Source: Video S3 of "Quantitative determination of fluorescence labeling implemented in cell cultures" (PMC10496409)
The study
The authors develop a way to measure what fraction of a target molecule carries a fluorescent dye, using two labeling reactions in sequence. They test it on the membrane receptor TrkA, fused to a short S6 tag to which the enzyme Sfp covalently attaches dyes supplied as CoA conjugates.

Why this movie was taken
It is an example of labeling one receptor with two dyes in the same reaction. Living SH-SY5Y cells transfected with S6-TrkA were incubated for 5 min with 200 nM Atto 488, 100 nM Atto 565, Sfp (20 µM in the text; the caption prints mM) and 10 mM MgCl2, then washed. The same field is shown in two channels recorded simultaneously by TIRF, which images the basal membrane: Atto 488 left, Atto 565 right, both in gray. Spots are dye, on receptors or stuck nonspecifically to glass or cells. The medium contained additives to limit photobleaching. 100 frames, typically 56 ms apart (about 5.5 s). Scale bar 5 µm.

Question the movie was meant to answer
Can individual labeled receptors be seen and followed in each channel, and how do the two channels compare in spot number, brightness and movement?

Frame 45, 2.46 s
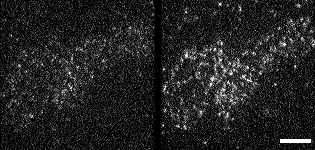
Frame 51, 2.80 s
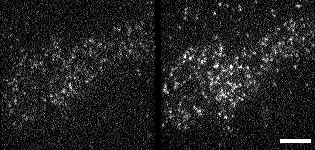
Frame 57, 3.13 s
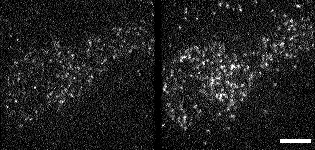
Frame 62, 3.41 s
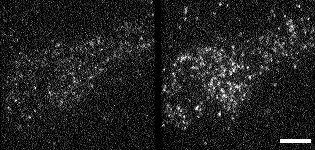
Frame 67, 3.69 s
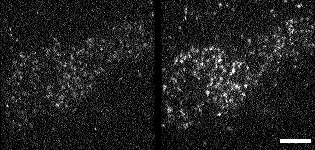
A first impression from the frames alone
Labeled TrkA thins out inside the footprint, leaving an arc along the opposite margin around a sparse interior. Seen: in the first second Atto 565 spots fill this interior unevenly. From about 2.35-2.8 s the middle looks sparser, and an arc of spots along the opposite margin joins the dense region to frame it (clear at 3.30, 3.64, 4.20 and 5.04 s). The notes follow the margin chain and short-lived loosening of crowds, but not this change several µm across. Established: at the measured 0.12 µm²/s, a zone 1.5 µm in radius takes about r²/4D, or roughly 5 s, to mix, so marked emptying within 1-2 s would be fast for diffusion alone. Inference: the basal membrane may lift a little from the glass there and leave the evanescent field, the margin may hold receptors better, or local bleaching may outrun replacement. The interior was already somewhat dim at the start, so only its deepening is new, and this is judged by eye.

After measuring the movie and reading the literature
Sparse patch was there from the start
In one cell, the thin patch of labelled receptors was present from the first second and did not measurably empty; the arc beside it stands out because one of the two dyes kept its signal there, for a reason this movie cannot settle.

The first reader saw labelled TrkA thin out inside a cell footprint, leaving an arc of Atto 565 spots along the far margin. This is one cell in one recording. Averaged frames do show a sparse interior, an arc and a dense zone late on, but the named event, emptying of the interior, is not demonstrated.

The interior held about 0.6 of the cell's mean 565 signal in the first blocks and ends near 0.5, with no step near frame 43. Against its surroundings it deepens by 0.18 log2 in 565 and 0.27 in 488. Simulated diffusing, bleaching dyes fell that far at the same site in 206 of 750 runs, at least 29 of 150 at every dye number tried. Detected spots there do drop from 2.0 to 0.4 per frame, faster than the cell, but those are very few spots. A true 40% loss could be missed.

What makes the arc stand out is different. The upper-left margin keeps its 565 signal while the cell loses 22%, and two other patches lose more than a third; Atto 488, on the same receptor population, does none of this. I first judged this to be chance. My own further tests count against that. Isolated-spot brightness overstates dye brightness, so dyes probably number nearer 900 than 385. At 900, the observed spread of change was reached in 0 of 150 runs at 0.1 µm²/s and 5 of 150 at 0.2; the arc's gain was reached in 0 of 750 runs overall. The sites were picked by eye and no model fitted every measure, but simple diffusion and bleaching probably do not suffice.

Membrane lifting is a poor answer, because the two colours' change maps do not correlate (0.08, null SD 0.14). Retention at the margin should also show in 488. Uneven 565 decay is possible: the left of the cell keeps 0.86 of its 565 signal, the rest 0.77-0.78. Glass spots were too variable to test illumination. The cause is therefore untested, and so is whether the lasting dimness reflects membrane height or receptor density.

The one independent movie shows changes of similar size but offers no test of this pattern. The passages and figures of the source paper that I read treat the movie only as a tracking example. The nearest paper opened, PMC11217499, shows that topography can mimic uneven density and recommends a membrane marker. Nothing new is established.

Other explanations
1. Interior membrane lifting during the movie, 0.06. Should dim both dyes. 565 and 488 change maps do not correlate (0.08; shifted null SD 0.14); if shared membrane movement supplied the excess 565 variance (0.43² against about 0.35²) I would expect about 0.5 (inference). Against my view: the interior itself does fall slightly in both dyes (-0.18, -0.27).

2. Margin retains or gains receptors, 0.07. For: arc gain in 0 of 750 simulations. Against: 488 on the same receptor population does not gain there.

3. Dye-specific local decay or uneven, changing 565 illumination, contributing to the arc, 0.3 (not exclusive of the main reading). For: 565 late/early is 0.86 left of x 50 and 0.77-0.78 elsewhere, 488 0.64-0.73 without that order. Test made: late/early of 30 glass spots is 0 to 9.6 with no clear map, too noisy to decide.

4. Chance alone for the whole pattern, 0.15: needs about 385-700 dyes and still does not give the arc.

5. Drift, splice or display as sole cause, below 0.02.

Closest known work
Nearest opened: PMC11217499 (passages): membrane topography makes randomly spread membrane molecules look clustered, and a second membrane marker corrects it. Same: apparent density is not receptor density, second channel as control. Differs: localisation microscopy, smaller scale, no forming arc. Left as new: nothing established.

PMC11082114 (opened, passages): TIRF tracking and simulation of p75NTR; same method, no density maps.

PMC5586345 (abstract only): MET receptor tracking and imaging correlation; different receptor, no emptying in the abstract.

PMC4361759 (abstract only): TIRF of T-cell membrane dynamics; bears only on lifting.

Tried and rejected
Chance as the sole cause: my own first conclusion, weakened by the recalibrated dye number. Fluctuation brightness was 338 observed against 864-926 simulated at 385 dyes. Lifting: dye maps uncorrelated. Drift: none at pixel precision. Step near frame 43: none. Hole scan: minima lie off the named site, (19,102) in 565 and (34,109) in 488. Illumination from glass spots: undecided. Positive control at 385-600 dyes: emptying to 35% found at the site in 93-100%, by scan in 40-93%. Spot amplitudes and decay in checks never matched together; the 488 channel was not calibrated (350 dyes predicts SD 0.50-0.60, observed 0.30). Landscapes come from the same movie; one built from early frames only gave similar SDs (12 runs each).

